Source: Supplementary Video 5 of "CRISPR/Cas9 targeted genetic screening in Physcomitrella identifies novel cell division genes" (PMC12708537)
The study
The authors look for uncharacterised genes that may act in cell division in the moss Physcomitrium patens (Physcomitrella). They pick candidates by co-expression with known mitotic genes, then mutate them with CRISPR/Cas9 or tag them with a fluorophore and image living cells.

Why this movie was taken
It is part of the localization screening. A caulonemal apical cell is filmed through division. The candidate protein, called SpinMi, is tagged with mNeonGreen at its own gene (green, SpinMi-mNG); mCherry-alpha-tubulin marks microtubules (magenta, MTs). No drug treatment is mentioned. Three panels, left to right: MTs, SpinMi-mNG, merged. One stack every 2 min (5 µm depth, 2.5 µm steps), best focal plane shown. The printed clock runs from -4 to 42 min; the caption does not define zero, but elsewhere the paper sets zero at nuclear envelope breakdown. The paper notes background autofluorescence in such cells, including from chloroplasts. Scale bar 10 µm.

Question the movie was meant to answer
Where is the tagged protein in the cell over time, and how does its distribution compare with that of the microtubules?

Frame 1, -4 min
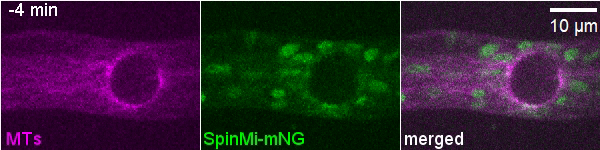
The caulonemal apical cell is the tip-growing stem cell of a moss filament; it divides repeatedly, leaving a subapical cell behind. Moss protonemal cells are known to build spindles without centrosomes, from microtubules that gather around the nucleus and invade the nuclear space once the envelope breaks down. A phragmoplast, a microtubule array with a midzone where plus ends meet, then guides vesicles to build the cell plate. Here tubulin reports these arrays, while SpinMi, tagged at its own gene and so probably near native levels, shows whether and when the protein joins them.

The cell is now most likely in late prophase. Its round nucleus still excludes tubulin, so the envelope is apparently intact, and microtubules form a dense, uneven cage around it, with others running lengthwise through the cytoplasm, more of them on one side of the nucleus. SpinMi has no clear microtubule pattern: the nucleus is dark, and only a weak haze fills the cytoplasm, slightly stronger around the nucleus, which could be soluble protein or background. The bright oval bodies are probably autofluorescent chloroplasts, since they do not follow the microtubules. SpinMi may be scarce, dispersed or not yet able to bind; envelope breakdown will test this.

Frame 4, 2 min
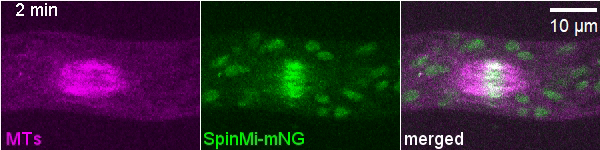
The cell has lost its nuclear envelope and built a bipolar spindle, and SpinMi has joined it in one place only, the middle. The nucleus still excluded tubulin at -2 min; at 0 min it had shrunk and become angular, with tubulin starting to seep in, as expected at breakdown. By 2 min microtubules fill the former nuclear space as lengthwise bundles, probably including some from the prophase cage.

SpinMi forms a band across the spindle equator, absent at 0 min and so assembled within about two minutes. It is not a general microtubule coat, because the polar halves carry plenty of tubulin but little SpinMi. Its short streaks along the spindle axis suggest binding where microtubules from the two halves overlap, though without a DNA or kinetochore marker, chromosome association remains possible. The cytoplasmic haze has not clearly weakened as the band formed, so the source of the recruited SpinMi is unresolved; a soluble pool may be partly hidden by background. The chloroplast-like bodies stay outside the spindle.

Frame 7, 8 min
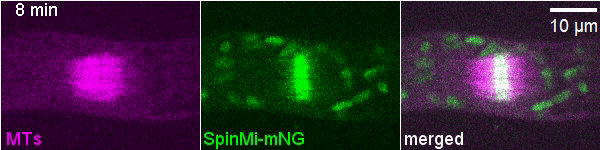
The cell has matured its spindle into what is most likely metaphase, and SpinMi has concentrated further at the equator. The microtubules have drawn together from an elongated early spindle, about 13 µm long and 8 µm wide, into a shorter, broader barrel of about 11 by 10 µm with blunt ends, as expected for a spindle without centrosomes. Neither the spindle nor the SpinMi band has split, so anaphase has apparently not begun.

SpinMi changed fastest between 2 and 4 min, when its separate streaks merged into a narrower, nearly continuous plate; the plate then lengthened across the cell as the spindle widened. Probably the antiparallel overlaps are being aligned and bundled as the halves come into register, with more SpinMi binding there. In moss, MAP65 crosslinkers mark such overlaps in metaphase. Tubulin stays strong through the band, which fits this reading, but aligned chromosomes or kinetochores would occupy the same plane. Anaphase should separate the options: kinetochore protein would move poleward, overlap protein would stay central.

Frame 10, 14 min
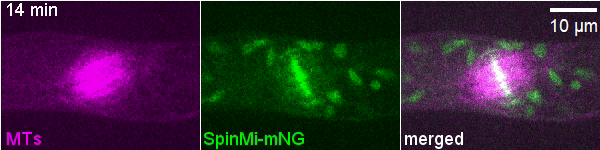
The cell has most likely gone through anaphase and begun turning its spindle into a phragmoplast, while SpinMi stayed in the middle. Between 8 and 12 min the spindle lengthened from about 11 to 14 µm and its blunt ends tapered, consistent with the halves being pushed apart. By 14 min the microtubules form a more diffuse, rounded array, still two-sided about SpinMi. In a control cell of the same study with labelled chromosomes, they separate between 8 and 10 min as the spindle tapers, so the timing here is plausible but inferred.

The SpinMi band never split or moved poleward, which weakens the kinetochore and chromosome readings and favours midzone overlaps. Position alone does not identify the protein, since in moss even CENP-O, an inner kinetochore protein by homology, sits at the spindle midzone (PMC6433463). SpinMi stayed broad until 12 min, then by 14 min thinned to about two thirds of its width, from roughly 4 to under 3 µm, and lost at least a third of its signal per unit length. In moss, kinesin-4 is known to shorten phragmoplast overlaps; a similar shortening could explain this, with some SpinMi released.

The spindle and its SpinMi plate also tilted from 10 min onward and remained oblique. Caulonemal cells typically build oblique cross walls, so this tilt may foreshadow the plane of the cell plate.

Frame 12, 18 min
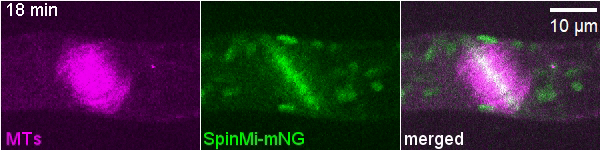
The cell has built a phragmoplast and is expanding it toward its side walls, with SpinMi marking the midzone throughout. The microtubule array changed from a tapered oval into a broad disc-like array, wider across the cell and shorter along the division axis. Meanwhile the bright part of the SpinMi line grew from about 9 to 14 µm, and its faint ends, which were about 14 µm apart, now span about 19 µm and approach the cortex on both sides. In plant phragmoplasts, new microtubules assembled at the leading edge drive such growth (PMC11074315); SpinMi probably binds the overlaps they form, although its own role is not shown.

As the line lengthened its brightest part became fainter, but its summed signal in this section rose, so more SpinMi probably loaded as new midzone was added; dilution of a fixed amount would not explain this. Neither microtubules nor SpinMi has visibly cleared from the centre, so the array has not become a hollow ring. SpinMi could now also associate with the forming cell plate, which is unlabelled.

The midzone tilted further, by about 14 degrees, strengthening the link to an oblique cross wall.

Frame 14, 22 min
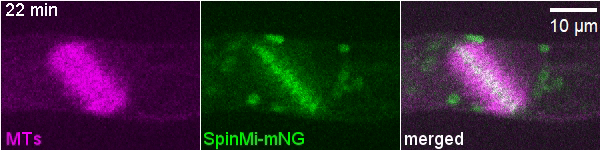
The phragmoplast is now remodelling from a thick, centre-heavy array into a thinner, more even disc, while SpinMi holds its midzone from edge to edge. Dense microtubules had lagged slightly behind the faint SpinMi ends at 18 min; by 22 min they fill almost the whole line, and the array has thinned along the division axis by a little over 1 µm, from about 9.5 to 8 µm. Probably the older, long central microtubules are shortening or being lost as shorter ones are added at the margins, as known in other phragmoplasts. Tubulin has evened out but not cleared from the centre.

The outer span of the SpinMi line gained only about 1 µm, so its rapid expansion has ended, probably because it is nearing the cortex. Its bright part nevertheless lengthened from about 14 to 18 µm, nearly all by 20 min, as the faint margins filled in. It remains narrow, with no spread toward the microtubule minus ends, which still fits overlap binding, though association with an unlabelled cell plate remains possible.

The midzone tilted about five degrees more, mainly because one edge shifted along the side wall. The phragmoplast's plane therefore appears still adjustable, before any visible sign of attachment.

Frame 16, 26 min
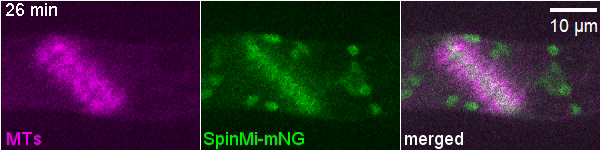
The phragmoplast has begun to disassemble from the inside out, and SpinMi is fading with it. Tubulin weakened across the array by 24 min and further by 26 min, most clearly in the middle, which is now thinner and patchier than the two margins. Bleaching alone should not favour the centre, so microtubules there are probably depolymerising where the cell plate is most advanced, as in other phragmoplasts, while the margins keep theirs. The clearing is partial: the centre still holds microtubules.

SpinMi still spans the midzone without a central gap, but its line is fainter and more diffuse, perhaps because overlaps are being lost or becoming less aligned; a slight focus change could also blur it. It has not stayed as a sharp line while tubulin declined, so there is no sign yet of stable transfer to the cell plate.

The midzone lengthened by about 2 µm, mainly as one edge slid along the side wall, with little further tilt. Both ends now lie close to the cortex, though attachment cannot be seen.

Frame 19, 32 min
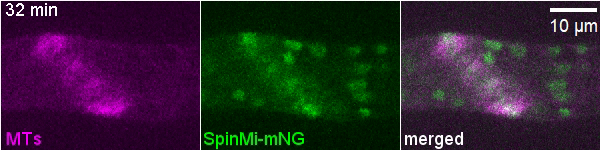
The phragmoplast has cleared most of its central microtubules and become a ring, seen in section as two dense margins at the side walls. The disc was still nearly continuous at 28 min, thinned through the middle at 30 min, and by 32 min kept only faint, patchy tubulin there while the margins stayed bright. This selective loss supports the inside-out disassembly noted earlier. In other phragmoplasts, microtubules persist at the rim to deliver vesicles where the plate is still unfinished, and that is probably happening here as it joins the parental wall.

SpinMi follows the same pattern. It gathered into a spot at one margin by 28 min and stands out at both by 32 min, while its central line breaks into a weak haze over the remaining tubulin. This favours binding to surviving overlaps over stable retention on the older, central cell plate. The midzone gained less than 2 µm in ever smaller steps, with almost no change of tilt, so expansion has probably ended at the cortex.

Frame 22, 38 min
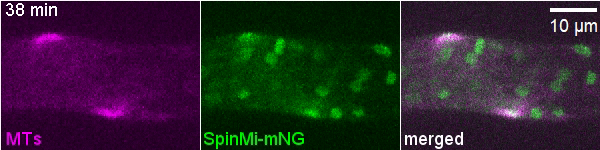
The phragmoplast is down to its last remnants, pressed against the side walls where the new cross wall should be joining the parental wall. The central microtubules thinned at 34 min, were barely above the cytoplasm at 36 min and were no longer distinct from it by 38 min. The two margins meanwhile flattened from patches about 4 µm deep at 32 min to caps about 2.5 µm deep along the cortex by 38 min, shifting no more than about 1 µm along the wall. Probably their inner microtubules depolymerise as the plate is completed outward, leaving only those serving its last unfinished edge; fusion itself is unlabelled.

SpinMi lost its central haze over the same minutes and now remains only at the two caps, in spots about 3 µm long along the wall against about 5.5 µm for the microtubules, near their middle. It is thus still a midzone protein, probably on the last overlaps. It left no line across the completed part of the plane, which argues further against stable retention on the cell plate. Diffuse cytoplasmic signal rose slightly for both tubulin and SpinMi, which may include protein released from the dissolving array.

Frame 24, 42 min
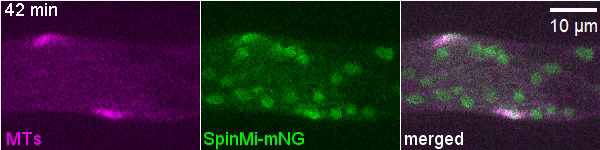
The cell keeps its last phragmoplast remnants at the two side walls, so cytokinesis is nearly finished but not demonstrably complete. Both microtubule caps hold their place from 38 to 42 min but go on shrinking, losing roughly a quarter to a third of their area. Probably the remaining microtubules are being dismantled gradually as the plate edge fuses with the parental wall.

SpinMi stays with both caps and never returns as a line across the plane. Its patches are now about 3.5 µm long: still shorter than the microtubules, about 5 µm, at one wall, but nearly equal to them at the other, where the microtubule cap has shortened to about 4 µm. Binding to the last overlaps is therefore plausible, but the narrow midzone position is resolved at one cap only.

The chloroplasts shift by several micrometres and more of them gather on both sides of the division plane, probably as the cytoplasm reorganises once the array no longer excludes them. Most lie clear of a line joining the caps, but one faint body lies on it, so they are weak evidence for the new partition, which is unlabelled.

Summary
The caulonemal apical cell divides by building, without centrosomes, a spindle that it then converts into a phragmoplast, the array that guides cell plate assembly. At -4 min microtubules cage an intact nucleus, and SpinMi shows no clear microtubule pattern. The envelope apparently breaks down around 0 min. By 2 min a bipolar spindle has formed with SpinMi at its equator, and by 8 min SpinMi is a compact plate across a barrel-shaped, probably metaphase spindle. The spindle lengthens and tilts from about 10 min, and by 14 min it is becoming a phragmoplast while the SpinMi band thins. The phragmoplast expands to near the side walls by 22 min, with SpinMi along its midzone. Microtubules are then lost from the centre outward, leaving two margins by 32 min and thin cortical caps by 38 min, which are still shrinking at 42 min. SpinMi is lost from the centre with them and persists at the caps. Chromosome separation, vesicle delivery and wall fusion are inferred, because chromosomes, vesicles and the cell plate are unlabelled.

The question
The movie answers the localization question clearly at the scale of whole arrays. SpinMi has no distinct microtubule association before envelope breakdown (-4 min). It then occupies the spindle equator (2 to 12 min), the phragmoplast midzone (14 to 26 min) and finally the surviving margins (32 to 42 min). Microtubules extend well to both sides of it at 8 and 22 min, so SpinMi marks a subset of the array. Binding to antiparallel overlaps is the best reading, since the band never split poleward, but overlaps are not resolved. Midzone position alone does not name the protein family, since in moss CENP-O, a kinetochore protein by homology, also sits at the spindle midzone (PMC6433463). Any nuclear or chromosomal association is only partly tested without a DNA marker. At 42 min SpinMi is still shorter than the microtubules at one cap, but not clearly at the other. One cell shows neither variability nor function.

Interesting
1. SpinMi loads onto the equator within about two minutes of breakdown, although microtubules were already abundant around the nucleus. Mitotic phosphorylation or newly formed overlaps could permit binding. The timing is clear, the cause a guess. Test it by imaging SpinMi with MAP65, mutating candidate phosphosites and inhibiting mitotic kinases.

2. The spindle and its SpinMi plate tilt from 10 min, before the phragmoplast forms, and the tilt later increases. The oblique plane of the cross wall may therefore begin in the spindle and be refined by the phragmoplast; a control cell with labelled chromosomes in the same study also separates them along a tilted axis. I am confident of the tilt, less of its significance. Test it by measuring spindle, phragmoplast and final wall angles in many cells, with actin or myosin perturbed.

3. Faint SpinMi ends extend slightly beyond the dense microtubules at 18 min, and SpinMi remains at the last cortical caps. It could act at the leading edge, where moss myosin VIII also gathers after marking the spindle midzone (PMC4171706), or sparse microtubules there may simply be hard to see; I am moderately unsure. Test it with faster, higher-resolution imaging, a cell plate dye, and phragmoplast expansion rates in spinmi mutants.

